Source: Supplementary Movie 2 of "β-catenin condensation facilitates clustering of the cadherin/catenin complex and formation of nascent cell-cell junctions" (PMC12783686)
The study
The authors mix purified recombinant proteins in a test tube, and also image cultured cells, to ask whether β-catenin's ability to form condensates matters for the organisation of the cadherin complex.

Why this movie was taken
It belongs to the in vitro droplet assay; there are no cells in the view. Wild-type mEGFP-β-catenin (green), mCherry-α-catenin (magenta) and the cytosolic tail of E-cadherin fused to mTagBFP2 (cyan) were premixed at 1 μM each. The crowding agent PEG-8000 (10%) was then added, and a drop was put on a slide and imaged by spinning-disk confocal microscopy. The bright spots are protein droplets; where all three colours overlap strongly they look whitish. Single merged panel, one frame every 3.16 s; the printed clock (minutes:seconds) runs from 00:00 to 00:53. Scale bar 1 µm. White arrows in the first frame are the authors' annotation. It is the second of two example movies of this mixture.

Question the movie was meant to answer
How do droplets containing the three proteins behave over about a minute, in position, shape, number and colour?

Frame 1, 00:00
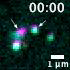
Three purified proteins of the cell-cell adhesion complex have come together into droplets. In cells, β-catenin binds the E-cadherin cytosolic tail through its armadillo repeats and binds α-catenin near its N-terminus, so it bridges cadherin to the actin-binding protein. Here there is no membrane or actin. PEG crowds the proteins and favours condensation, probably helped by weak multivalent contacts of β-catenin's disordered ends, whose aromatic residues promote its droplet formation in the same PEG in other work (PMC11460698). The movie asks whether the three partners share one condensed phase and whether it behaves like a liquid, with droplets that drift, meet, fuse and round up.

Condensation has already happened: about four main bodies, each roughly half a micrometre across or somewhat larger, stand out from a dim background of dilute protein. The brightest droplet and one arrowed droplet contain strong overlapping signal from β-catenin and the E-cadherin tail, with α-catenin shifted toward one edge. The shift is on the same side and nearly equal, just under 0.2 µm, in three droplets, so it is more likely a channel offset than an α-catenin shell. The other arrowed body shows α-catenin displaced further, by about 0.4 µm, from a diffuse β-catenin/E-cadherin signal. It may have moved between colour exposures, or be a separate α-catenin-rich droplet; one frame cannot decide. The arrowed bodies are still separate, about 1.1 µm apart centre to centre in α-catenin and 1.4 µm in β-catenin, and their size near the resolution limit hides internal structure.

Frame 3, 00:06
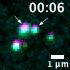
One droplet is wandering toward its neighbour, and all three proteins travel with it, which suggests that they share one body. In the left arrowed droplet, the β-catenin/E-cadherin tail signal closes up on α-catenin by 00:03, and by 00:06 the three overlap with only the small offset seen in the other droplets. The first-frame split was therefore most likely motion between colour exposures, and a separate α-catenin-rich droplet is now less likely.

The droplet moved roughly half a micrometre or more in six seconds, plausible for Brownian drift in viscous PEG solution. Its brightening probably reflects steadier overlap or a move into focus rather than protein recruitment. The other three droplets barely move, perhaps because they touch the glass.

The arrowed pair now sits about 0.75 µm apart, centre to centre, nearly edge to edge. Two separate peaks remain, so they have not fused; the faint signal between them could be optical blur rather than contact.

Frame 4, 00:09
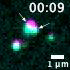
The two arrowed droplets have met, or at least come too close to resolve by eye, the first step a liquid phase would need to coalesce. Their centres closed from about 0.8 to about 0.5 µm within one 3-second interval, mainly because the left droplet drifted on toward its slower neighbour. β-catenin and the E-cadherin tail now form a continuous band about 1.1 µm wide, with no clear dip between the former peaks, though the display is near its maximum there and could hide a shallow one.

Fusion is not shown: the band is still wide and angular, and it is what two separate droplets about half a micrometre apart would give, whether touching, in early fusion, or overlapping in depth. A liquid pair should next round up; a gel-like pair should stay elongated.

α-catenin forms a single cap displaced about 0.35–0.4 µm from its partners, twice the shift in the nearly still droplets. Since the pair is moving, this probably reflects motion between colour exposures added to the fixed offset, rather than α-catenin demixing. The other two bright droplets hold position, so the approach is local and not due to stage drift.

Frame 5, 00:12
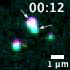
The two droplets stay together but have not rounded up. The joined outline has swung from lying side by side to an oblique, nearly upright shape about 1.2 µm long and 0.8 µm wide. One end stays at the slower droplet's position, while the other has moved about half a micrometre around it, so the mobile droplet has probably rolled or drifted around its partner. The continuous band at 00:09 therefore looks more like two adjoining droplets than completed coalescence. A weak bridge between them is plausible, but overlap in depth remains possible.

α-catenin supports two bodies: its signal is strong over the mobile droplet and drops to a weak shoulder over the slow one. The slow droplet was already the dimmer of the two in α-catenin before they met, so each seems to have kept its own contents; the α-catenin-poor end need not mean demixing, and part of it is the fixed offset. The α-catenin cap at 00:09 lay where the mobile end is now, which supports motion between colour exposures. The other two droplets hold position, so this rearrangement is local.

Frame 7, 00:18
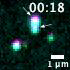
The pair stays together and keeps turning but does not relax into a sphere, and it still looks like two droplets side by side. The mobile end swings about a quarter of a micrometre further around a nearly fixed partner, so the body goes from oblique to upright. It looks broader and more compact at 00:15, but by 00:18 it is again about 1.3 µm long and 0.75 µm wide, so that rounding was probably reorientation or overlap in depth rather than completed fusion.

α-catenin shows this most clearly at 00:18: a strong peak over the mobile droplet and a weak one over the slow droplet, about 0.6 µm apart. The weak peak is about as bright as the slow droplet was before the two met, so an α-catenin-poor half is expected if the contents have not mixed and does not by itself mean demixing. β-catenin and the E-cadherin tail look continuous along the body partly because their display is near its maximum in both droplets. The shift of α-catenin from the mobile droplet's flank at 00:15 to its far end at 00:18 fits motion between colour exposures.

Staying together for about 9 s while turning favours weak adhesion or trapping by the neighbour over a chance crossing. In other condensates, droplets several micrometres across took from about 0.03 to 2 s to fuse (PMC8514506), so these are either unusually viscous or partly gelled, or, more simply, have not yet formed a wide bridge.

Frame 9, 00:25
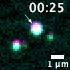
The two droplets have probably coalesced, and they did so late and fast. At 00:22 β-catenin still shows two lobes with a waist between them, a larger mobile droplet and a smaller slow one, with centres about 0.7 µm apart and an overall length of about 1.4 µm. That is nearly the spacing they had before they met, so no wide liquid bridge had formed and contact may even have been lost. By 00:25 one nearly round body, about 0.9 µm wide and 1.1 µm long with the channel offset included, lies near the slow droplet's place, as a liquid pair would become once surface tension could act across a bridge.

Fusion and rounding therefore took about 3 s or less. At 00:22 α-catenin is already one compact patch lying between the two β-catenin lobes, while β-catenin and the E-cadherin tail still extend out to the mobile end. This suggests that α-catenin was exposed later, while the pair was collapsing or just after. The roughly 13 s spent side by side was probably waiting for a bridge to open rather than slow flow, which makes the stiff, gel-like reading at 00:18 less likely.

All three proteins now overlap broadly in one body, so the α-catenin-poor half has gone. One droplet sliding above the other remains possible, so the round shape must persist. The other droplets stay put.

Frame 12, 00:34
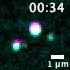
The fused droplet holds its compact, nearly round shape for another 9 s, which makes true coalescence much more likely than one droplet sliding over the other. A stacked or loosely stuck pair would probably have swung apart or lengthened again, as the pair did at 00:18. The body instead stays about 0.9 µm wide and 1.1 µm long, and part of that extra length is just the channel offset. Surface tension has probably finished most of its work, leaving little shape change to drive.

β-catenin, the E-cadherin tail and α-catenin overlap strongly through the centre from 00:28 on. The α-catenin-rich upper edge and α-catenin-poor lower edge match the offset in the unfused droplets, so one shared phase explains the pattern without demixing. The saturated centre, however, cannot show how well the contents mixed.

The fused droplet drifts only about 0.1 µm, perhaps because it touches the glass. Its neighbours remain separate and in place.

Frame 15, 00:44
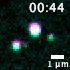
The system has settled: the fused droplet stays one compact, nearly round body, now about 19 s after it contracted, and shows no net drift, relengthening or splitting. This further favours true coalescence over stacking. A rounded droplet has little excess surface left for surface tension to remove, so stillness is expected, though it no longer tests how fluid the interior is.

β-catenin, the E-cadherin tail and α-catenin keep the same broad overlap, with the same α-catenin-rich edge as the still neighbours, so there is no sign of the three partners separating over this time.

The smaller droplets neither move nor visibly shrink, so any transfer of protein from small to large droplets is too slow to detect here. A faint speck stays about 0.75 µm from the bright unfused droplet, similar to the arrowed pair's spacing before contact, yet they do not merge. Encounter, which needs a mobile droplet, is probably what limits further fusion; glass contact may hold these in place.

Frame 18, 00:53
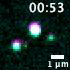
The droplets have stopped rearranging: over these last 9 s none moves, fuses, divides or measurably changes size. The fused droplet has now kept its compact shape for about 28 s since 00:25, so its coalescence looks irreversible on this timescale, as expected once surface tension has little surface left to remove.

Over the whole movie, four main bodies became three through one encounter: about 13 s side by side, with two lobes still distinct at 00:22, and then fusion and rounding within about 3 s. That is liquid-like behaviour, but a single fusion near the resolution limit cannot give a viscosity or show how freely molecules exchange inside.

β-catenin, the E-cadherin tail and α-catenin remain together in the fused droplet, with no progressive demixing. The smallest droplet carries α-catenin too, with the same small offset as the others, but its signal is steadily weak: relative to β-catenin, about half that of the bright unfused droplet. A lower α-catenin content is possible, but the α-catenin background is displayed as black, and that cut-off removes proportionally more from dim droplets. The faint speck still has not merged with its neighbour.

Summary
Crowding by PEG favours condensation of β-catenin, α-catenin and the E-cadherin tail into shared droplets. β-catenin can bind both partners and so probably links them, helped by weak multivalent contacts. Four main droplets were already present at 00:00. One wandered toward a slower neighbour with all three proteins and lay against it by 00:09. The mobile droplet then swung around its nearly fixed partner, and the two stayed distinct: α-catenin showed two unequal peaks at 00:18, and β-catenin showed two lobes with a waist, about 0.7 µm apart, at 00:22. By 00:25 they had become one compact, nearly round body about 0.9 by 1.1 µm, as surface tension would do to a liquid once a bridge opened. That body kept its shape to 00:53, about 28 s, without splitting or lengthening, so coalescence is the best explanation. The two other main droplets stayed separate and nearly still, perhaps held by the glass. The three proteins showed no progressive separation; the α-catenin displacement fits a channel offset plus motion between colour exposures, and the α-catenin-poor half of the pair was the dimmer slow droplet before mixing.

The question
Partly answered. One droplet moves, comes up against its neighbour (00:09), stays beside it as a separate lobe (00:12–00:22) and fuses and rounds up within about 3 s (by 00:25), so four main droplets become three and the fused one persists (00:34–00:53). Position, shape and number after fusion are therefore clear, and the behaviour is liquid-like. All three proteins share the fused droplet, whose strong overlap is visible at 00:34 and 00:53. The authors' other example movie of this mixture shows the same sequence: two droplets side by side for several seconds, then one round, lasting body. Both are single-plane views near the resolution limit. Colour offset and a saturated centre prevent judging internal mixing, and the movie cannot show molecular exchange, the role of each protein, or whether cells do this.

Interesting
First, the droplets spent about 13 s side by side before fusing within about 3 s. At 00:22 their β-catenin lobes were almost as far apart as before they met, so they may have touched only weakly, lost contact, or lain at different depths; opening a bridge is probably the slow step, not flow of the liquid. I am fairly sure of the late, fast fusion and unsure of the cause of the wait. Fast three-dimensional imaging, or bringing droplets together with optical tweezers, would separate these.

Second, only one main droplet wandered, and the fused body settled near its slower partner's original place. Glass adhesion may limit encounters and slow coarsening. This is plausible but untested; compare passivated glass, plain glass and suspended droplets.

Third, α-catenin signal relative to β-catenin seems to differ between droplets: high in the bright ones and about half as high in the smallest. Binding of α-catenin may vary, or fusion may average different compositions, but small size, focus, saturation of β-catenin and an α-catenin background displayed as black could produce the same pattern. My confidence is low. Simultaneous, bead-registered imaging of raw intensity ratios across many droplets, with fluorophores swapped, would test it.

